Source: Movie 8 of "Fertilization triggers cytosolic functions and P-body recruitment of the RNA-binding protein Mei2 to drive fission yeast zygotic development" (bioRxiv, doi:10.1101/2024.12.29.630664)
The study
The authors use live imaging and genetics in Schizosaccharomyces pombe to ask where in the cell Mei2, a regulator of zygotic development, is located and acts. Nitrogen-starved haploid cells (gametes) can pair and fuse into zygotes, which can go on to form spores.

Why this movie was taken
To compare Mei2 with P-bodies (cytosolic RNA-protein granules) during sexual reproduction of otherwise wild-type cells. Columns, left to right: brightfield, Mei2-sfGFP (green), P-body marker tagged with mCherry (magenta), overlay. The top row (A) has the marker Edc3, the bottom row (B) Dcp2; these are different strains and fields. All tagged proteins are endogenous. Each row has its own clock (hr:min): A runs from 00:00 to 16:00, B from 00:00 to 11:30. Playback pauses at times to show enlarged, re-contrasted insets; these pauses and contrast changes are not biological. Scale bars 2 µm. Imaging is probably widefield epifluorescence, at about 25°C.

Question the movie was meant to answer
How is Mei2 distributed relative to Edc3 and Dcp2 in gametes and in zygotes, and does this change over time?

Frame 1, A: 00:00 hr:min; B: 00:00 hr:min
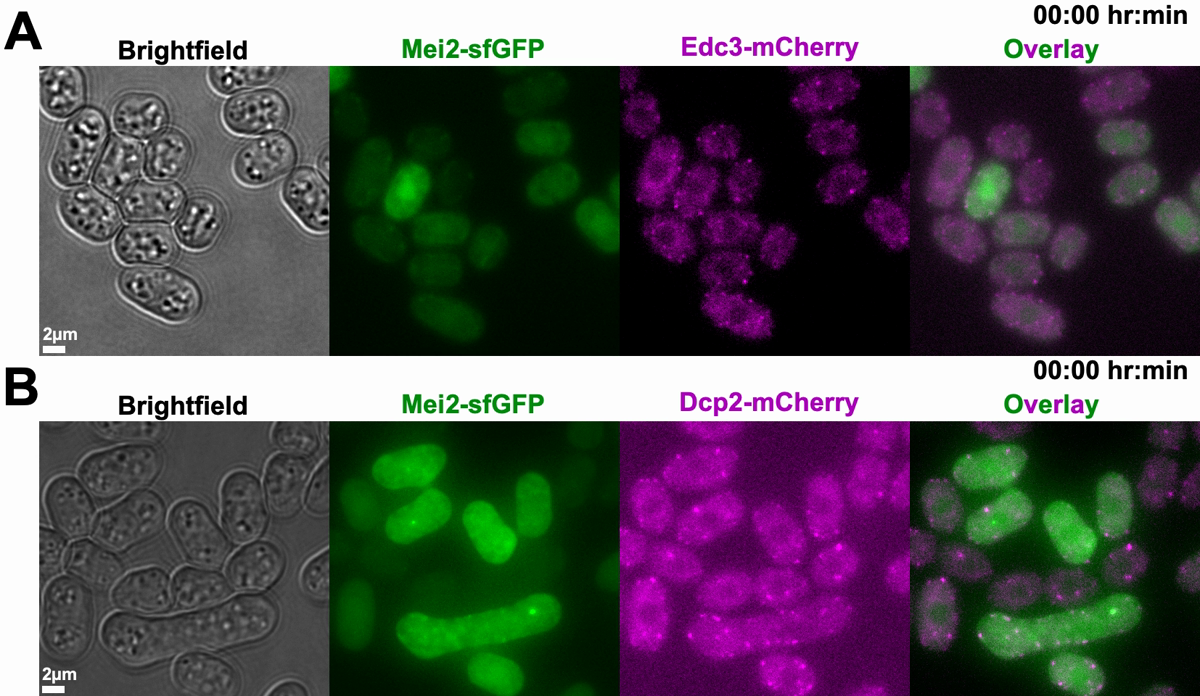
Starved of nitrogen, these fission yeast stop dividing and become gametes; P and M partners pair and fuse into zygotes. In earlier work, starvation induces Mei2 through Ste11, while the kinase Pat1 holds it inactive. Fusion switches on Mei3, which blocks Pat1 and frees Mei2 to drive meiosis. Edc3 and the decapping enzyme subunit Dcp2 mark P-bodies, cytosolic granules where mRNA decay factors gather. The experiment asks whether Mei2 joins these granules, and whether fusion changes that.

In row A the cells are short and unfused, as expected of starved gametes. They differ widely in Mei2 level, so they have probably not induced it in step. Their Mei2 is mostly diffuse through cytosol and nucleus, without clear granules, although Edc3 already forms many small foci, several near the cell edge.

In row B, Mei2-rich cells sit beside nearly dark neighbours. One long cell is probably a zygote already; it carries a bright Mei2 focus near one end, plus fainter patches. A shorter cell also has a Mei2 dot, which appears to fall in the Dcp2-poor nuclear area rather than on the nearby Dcp2 granule. That would fit the nuclear Mei2 dot known from meiosis, but one widefield frame cannot settle it.

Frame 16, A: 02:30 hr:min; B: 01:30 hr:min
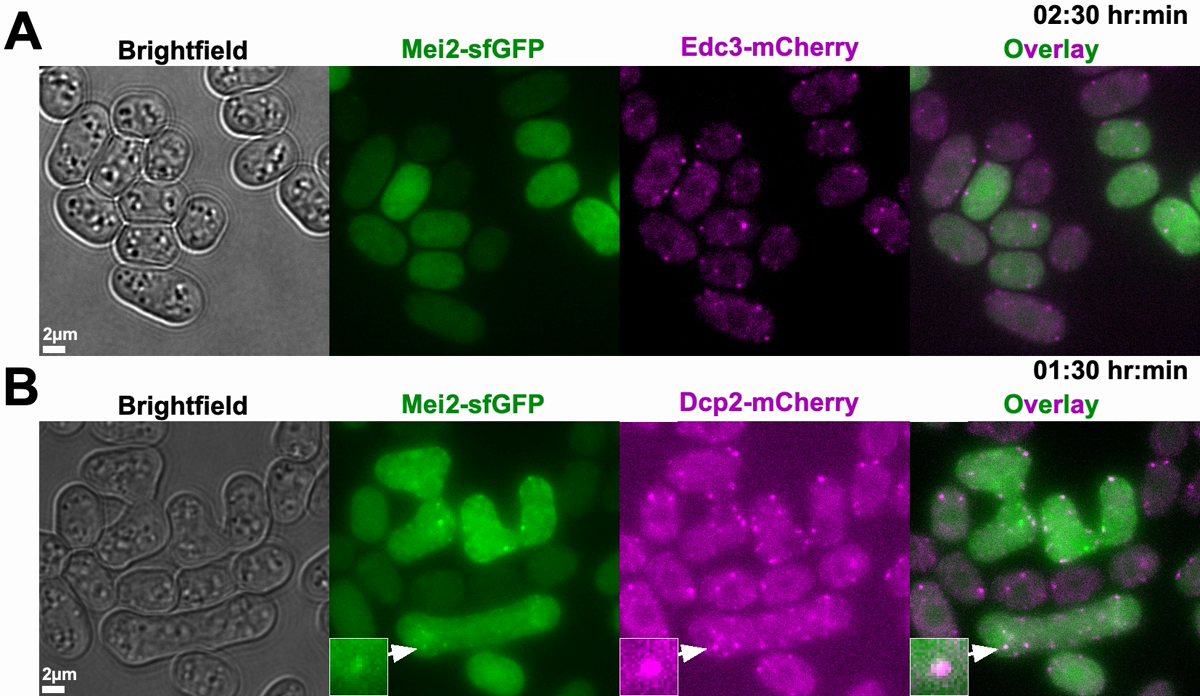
In row B, two pairs of gametes court: Mei2-rich neighbours bend and grow projections toward each other until their tips meet by 01:30. In other work, pheromone signalling focuses wall growth and later fusion here; these frames do not show whether the walls have opened. Several of the still-separate partners carry one Mei2 dot in the Dcp2-poor cell centre, probably the nuclear Mei2 dot; a companion movie with a nuclear marker shows that this dot forms in gametes and does not need fusion. From about 01:00 weaker Mei2 foci also overlap Dcp2 granules along the edges and projections. Fusion-blocked gametes in another companion movie stay mostly smooth, so these foci may mark walls just opening rather than entry before fusion.

In the probable zygote, a Dcp2-poor dot lies at one end, then the other, then the middle over 00:00 to 00:30. In meiotic prophase the zygotic nucleus swings between the poles carrying the Mei2 dot (PMC6789587), which would explain this. By 01:30 the dot is no longer distinct, Mei2 is slightly brighter at both ends, and the arrowed Dcp2 granule holds a weak Mei2 signal.

Row A's gametes remain unpaired. Several brighten in Mei2, suggesting continued induction, yet it stays diffuse even where Edc3 forms a prominent focus.

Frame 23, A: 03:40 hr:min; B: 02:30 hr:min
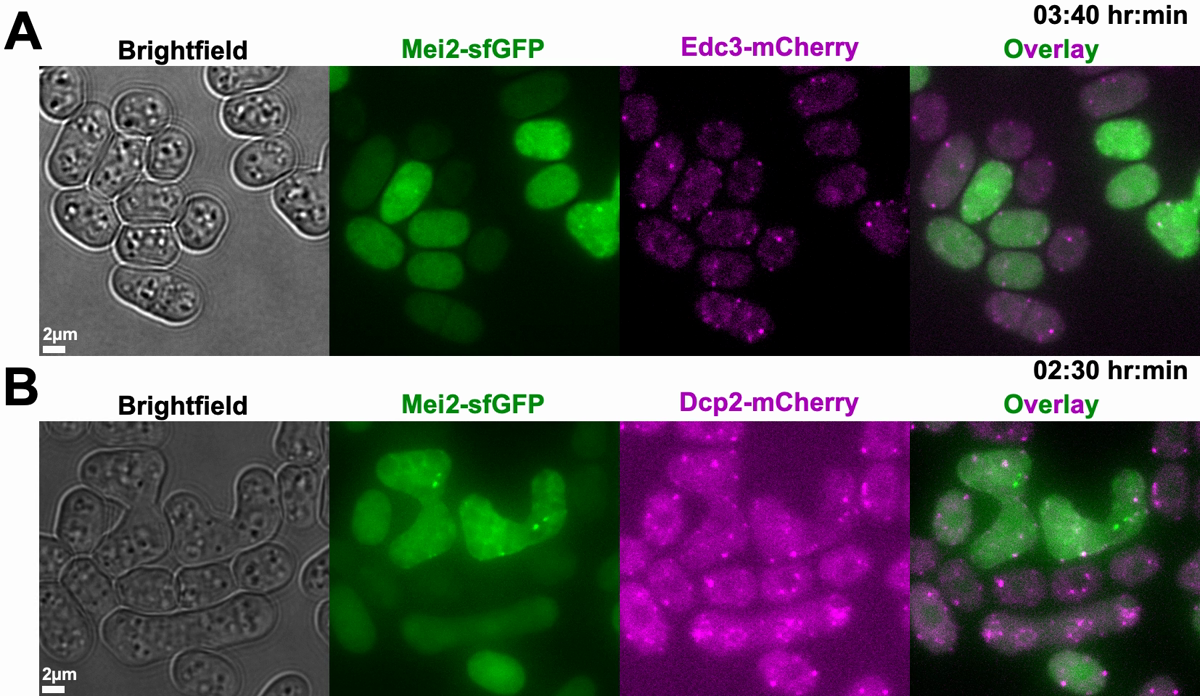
In row B both courting pairs have probably fused. Their projections have broadened into necks through which Mei2 signal is continuous, though no frame pins down when the wall opened. Fusion would let the partners' cytosols mix, which is known to induce Mei3 and relieve Pat1 inhibition of Mei2. Bright, Dcp2-poor Mei2 dots flank the junctions at first; by 02:20 to 02:30 two dots of one pair travel side by side within one half. They are probably the partners' nuclear dots, drawn together as the nuclei meet, while weaker foci at Dcp2 granules are a separate, cytosolic pool.

The older zygote passes through late meiosis. Its Mei2 collects in one rounded region at each end from about 01:40 to 02:00, probably two nuclei after meiosis I, then its signal falls to less than half by 02:30 as Dcp2 gathers into about four groups. Its bright neighbour barely dims, so bleaching alone is unlikely; Mei2 is probably being degraded. In a companion movie with a nuclear marker, Mei2 likewise falls as two nuclei become four.

In row A, one weakly Mei2-positive cell forms a septum, so not every cell had finished dividing, contrary to my first note. The cell at the field's edge changes shape, brightens and gains Mei2 foci, perhaps while mating, whereas most unpaired cells keep Mei2 diffuse.

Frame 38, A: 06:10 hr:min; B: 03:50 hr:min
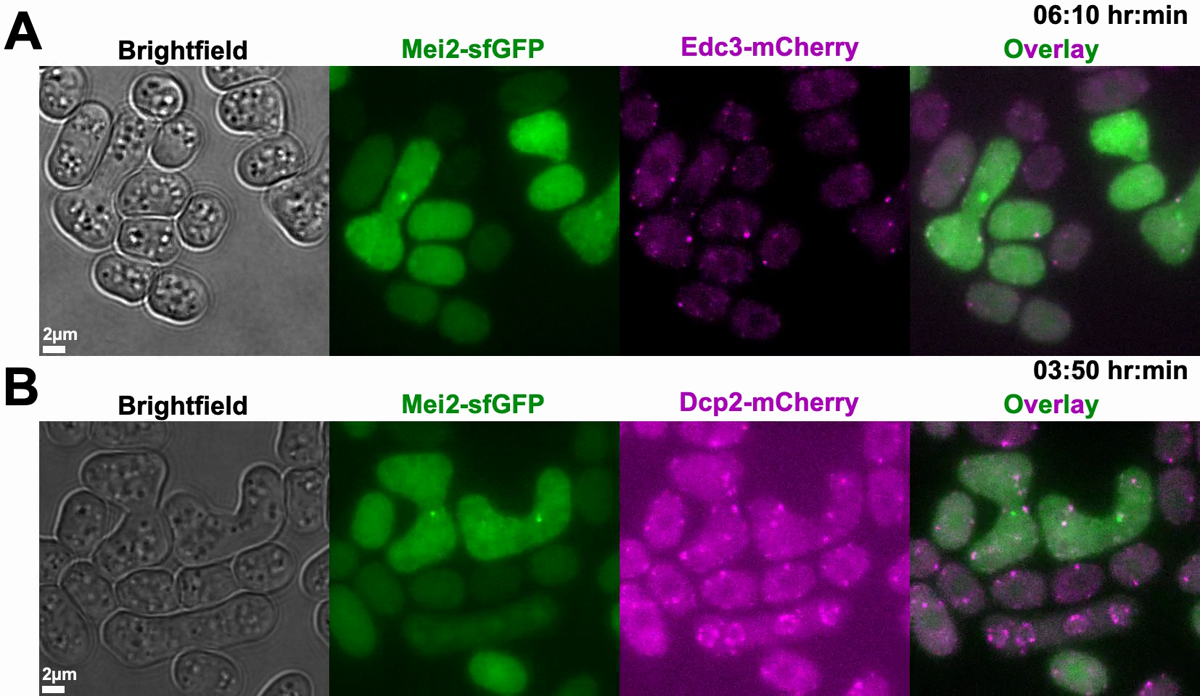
In row A, two gametes become a zygote. The brighter partner extends toward its neighbour, touches it by about 05:00, and by 06:10 the pair shares a broad neck. Their Mei2 levels are similar, but the dimmer partner had been brightening since about 02:00 and had already matched the other near 05:00, so this cannot show cytosol mixing. At 05:00 each partner has one Mei2 dot in its body; the extending partner's dot then nears the junction, and from about 06:00 one bright dot without an obvious Edc3 partner stands near the neck. Probably the two nuclei have met and their Mei2 dots joined. Nearby unpaired cells stay diffuse. Another Mei2-rich gamete is tapering toward its neighbour, and the septated cell has separated into daughters.

In row B, the two young zygotes now mostly show one dominant, Dcp2-poor dot each, which lies in different parts of the zygote from frame to frame. In other work, the two homologous sme2 loci that carry the dot pair early in meiotic prophase as the nucleus sweeps between the poles (PMC6789587), so these are probably horsetail-stage nuclei, though no nuclear marker shows it here. Other Dcp2 granules contain only weaker Mei2.

The older zygote's Dcp2 groups open into four ring-like clusters as Mei2 stays low. They probably surround four meiotic products, marking early spore formation.

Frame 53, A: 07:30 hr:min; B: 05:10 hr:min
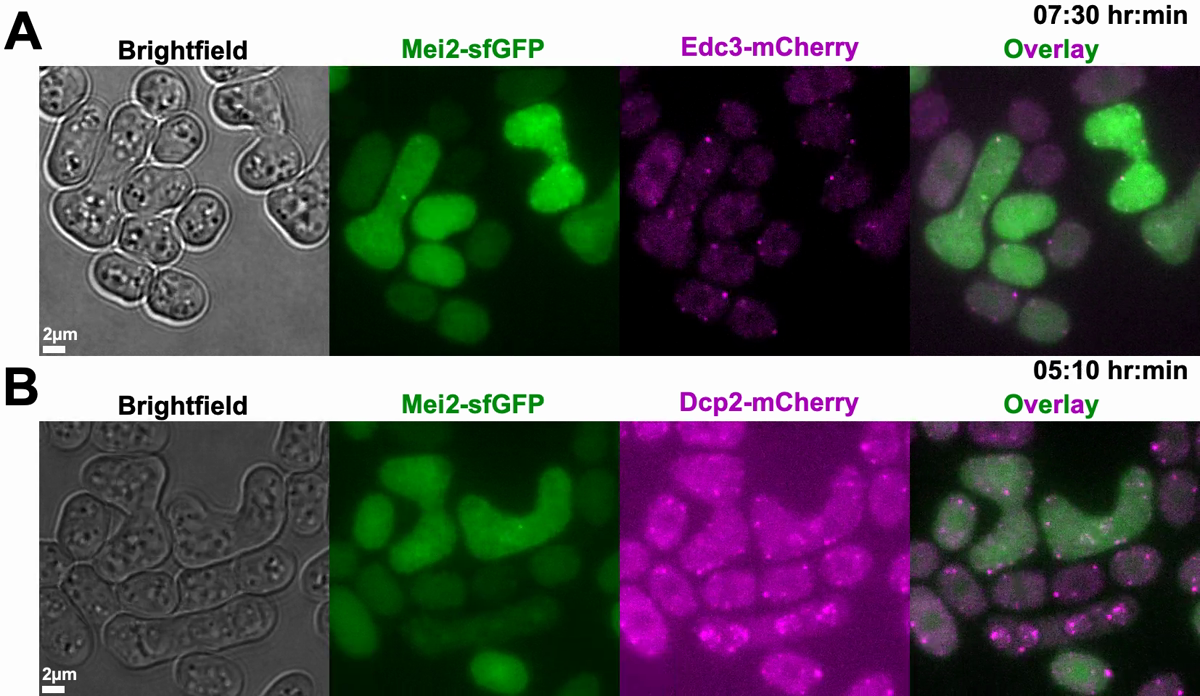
A second pair of gametes in row A mates. The tapering, Mei2-rich partner sends out a projection by 06:40, meets its neighbour by about 07:10, and by 07:30 a thin neck carrying Mei2 signal joins them. Both partners were already bright, so equal Mei2 levels cannot show cytosol mixing here. Small Mei2 foci now appear in the neck and the receiving partner, whereas nearby unpaired cells stay diffuse, again linking foci to mating.

In the earlier zygote, the arrowed peripheral granule contains both Mei2 and Edc3 at 06:40, so Mei2 can enter Edc3 granules too. Its brighter Edc3-poor dot sits in the receiving half at 06:30, in the other half around 06:50 to 07:00 and at the neck at 07:30. Such shuttling fits a nuclear Mei2 dot carried by horsetail movement, although the sampling is too sparse to follow each swing.

Row B's zygotes likewise keep two Mei2 populations: the arrowed granule at 04:20 shares Dcp2, while one zygote's Dcp2-poor dot near the neck persists but is fainter by 05:10. Its sister's dot is seldom distinct after about 04:00. In the older zygote, Dcp2 rings become denser, less regular clusters, consistent with cytoplasm rearranging around developing spores, and Mei2 remains low.

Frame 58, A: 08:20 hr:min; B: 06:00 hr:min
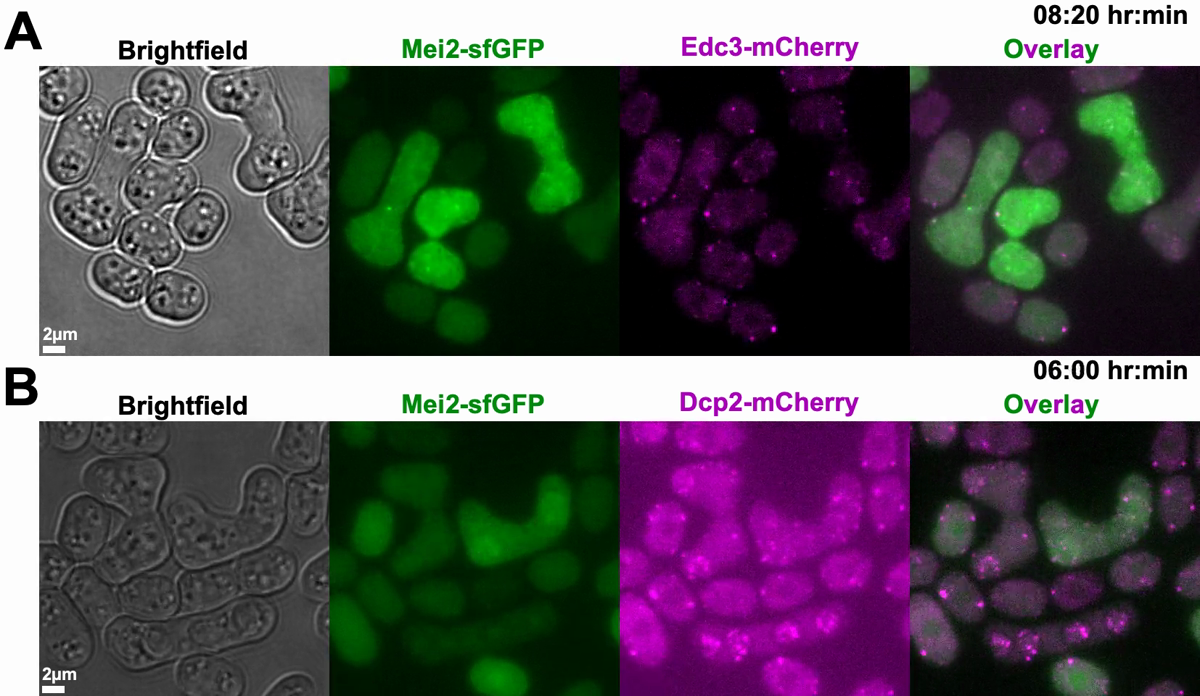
In row B, one of the two young zygotes moves on to late meiosis: its diffuse Mei2 falls by more than half from about 05:30 to 06:00 while neighbours stay bright, and by 06:00 Dcp2 gathers into a dense cluster in one half, with brighter patches in the other. The older zygote went through the same sequence, so Mei2 loss and Dcp2 reorganisation are probably a regular late step, with Mei2 actively degraded.

Its sister zygote lags slightly. Its single Mei2 dot is no longer distinct, and Mei2 is instead brighter in a rounded region in each half, as in the older zygote just before its loss, probably two nuclei after meiosis I. In the oldest zygote, rounded outlines emerge in brightfield by 06:00, so spores are probably beginning to form.

In row A, the edge cell loses most of its Mei2 between about 07:20 and 08:20, so it is probably a zygote in the same late step. A third pair mates: one Mei2-rich gamete tapers toward its neighbour by 07:50, and they meet by about 08:10, with Mei2 foci in both by 08:20. The second pair's neck widens as Mei2 foci persist, consistent with fusion. The first zygote retains Mei2, though about a third less than around 05:10, a slow decline that steady unmated neighbours do not share.

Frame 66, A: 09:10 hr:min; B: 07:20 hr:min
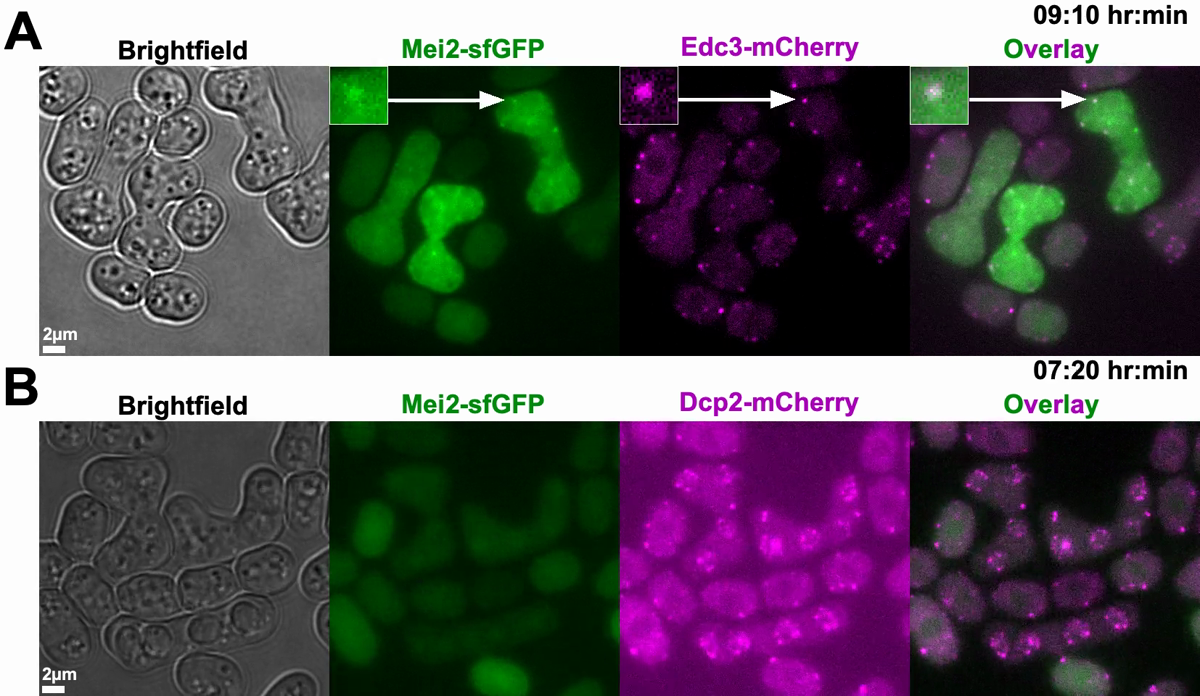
In row B, the lagging sister zygote now enters the same late-meiotic program: its diffuse Mei2 drops steeply from about 06:10 to 06:40 while bright unmated neighbours persist, which again favours degradation over bleaching. Its Dcp2 gathers into clusters by 06:40, and about four are clear by 07:20, some already ring-like, consistent with my guess that it had been between the meiotic divisions. The first young zygote now has clusters in both halves. In the oldest, the rounded bodies have gained sharper outlines beside the Dcp2 clusters, so spores are probably building their walls.

In row A, the edge cell keeps little Mei2 and its Edc3 granules are grouped, so Edc3 probably reorganises like Dcp2 after Mei2 loss. The third pair's neck widens with continuous Mei2 signal, indicating probable fusion, and a Mei2 focus persists in one partner. In the second pair's zygote, the arrowed peripheral granule contains both Mei2 and Edc3, while a brighter Edc3-poor dot stands near its neck at 08:30 to 08:40, probably the nuclear dot. The first zygote's dot fades by 09:00 although diffuse Mei2 remains; row B's zygotes also lost theirs before the late-meiotic drop.

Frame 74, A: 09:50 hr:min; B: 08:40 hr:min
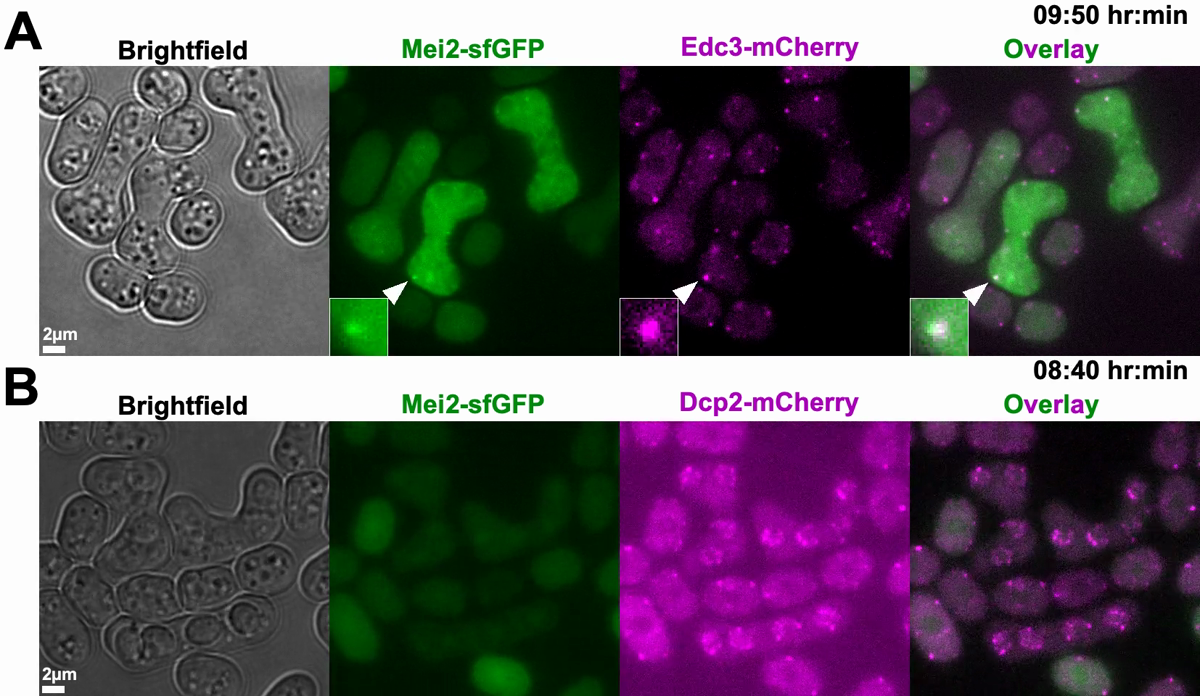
In row A, the third pair's zygote consolidates after fusion: its neck, still narrow at 09:10, becomes a broad bridge by 09:50, probably as the partners' walls are remodelled around the opening. Bright Mei2 foci lie together beside and within this neck from 09:20 to 09:40, probably the partners' nuclear dots converging as the nuclei meet, then become hard to see there. At 09:50 the arrowed peripheral granule contains both Mei2 and a strong Edc3 signal. All three row A zygotes have now shown such a shared granule, so Mei2 entry into P-bodies recurs after fusion, although most Mei2 remains diffuse. In the first zygote, Mei2 becomes brighter in a broad region of each half from about 09:20, like row B's zygotes between the meiotic divisions.

In row B, the two younger zygotes keep their Mei2 low while unmated neighbours stay bright, with no sign of recovery. Each has about four Dcp2 groups, several of them rings of granules around a dim centre, as the older zygote had after its loss. Cytoplasm is probably being enclosed around each meiotic product, but no spore-membrane marker shows this. The oldest zygote retains four Dcp2 clusters and rounded, spore-like bodies.

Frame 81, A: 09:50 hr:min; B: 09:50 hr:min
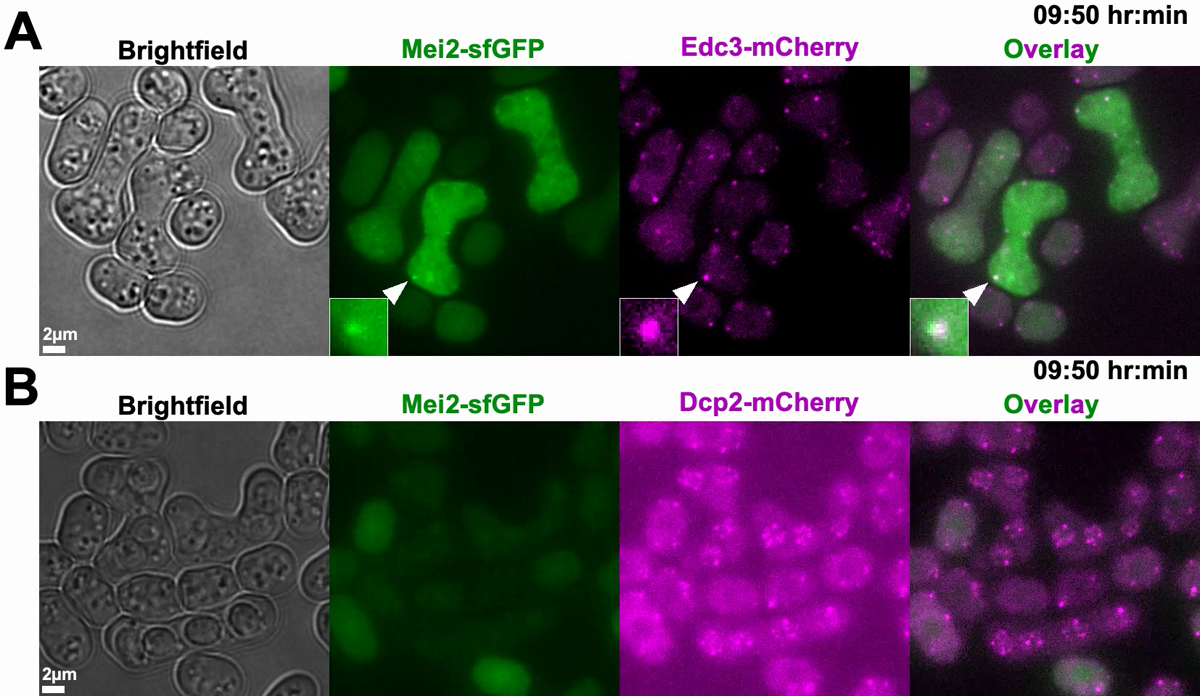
In row B, the two younger zygotes appear to package their meiotic products into spores. Throughout this hour their Dcp2 stays in about four groups, which look like rings of granules around a dim centre in some frames and like compact clusters in others. Granules probably move around an excluded body, most likely the nucleus, and focus changes which view appears, so these frames give no ordered ring-to-cluster step. In one younger zygote, rounded bodies now show in brightfield where the Dcp2 groups lie, so spore walls are probably starting to form. The other has equally compact Dcp2 groups but no clear spore outlines yet. Cytoplasmic P-body components are probably being enclosed with each nucleus, though without a spore-membrane marker the granules could still lie just outside.

Mei2 stays low in all three zygotes and forms no visible foci at the Dcp2 granules, so these granules persist without detectable Mei2 enrichment. Several unmated cells remain brighter in Mei2, although some dim slightly, which could include bleaching. The oldest zygote keeps its spore-like bodies. Row A is paused and adds nothing new.

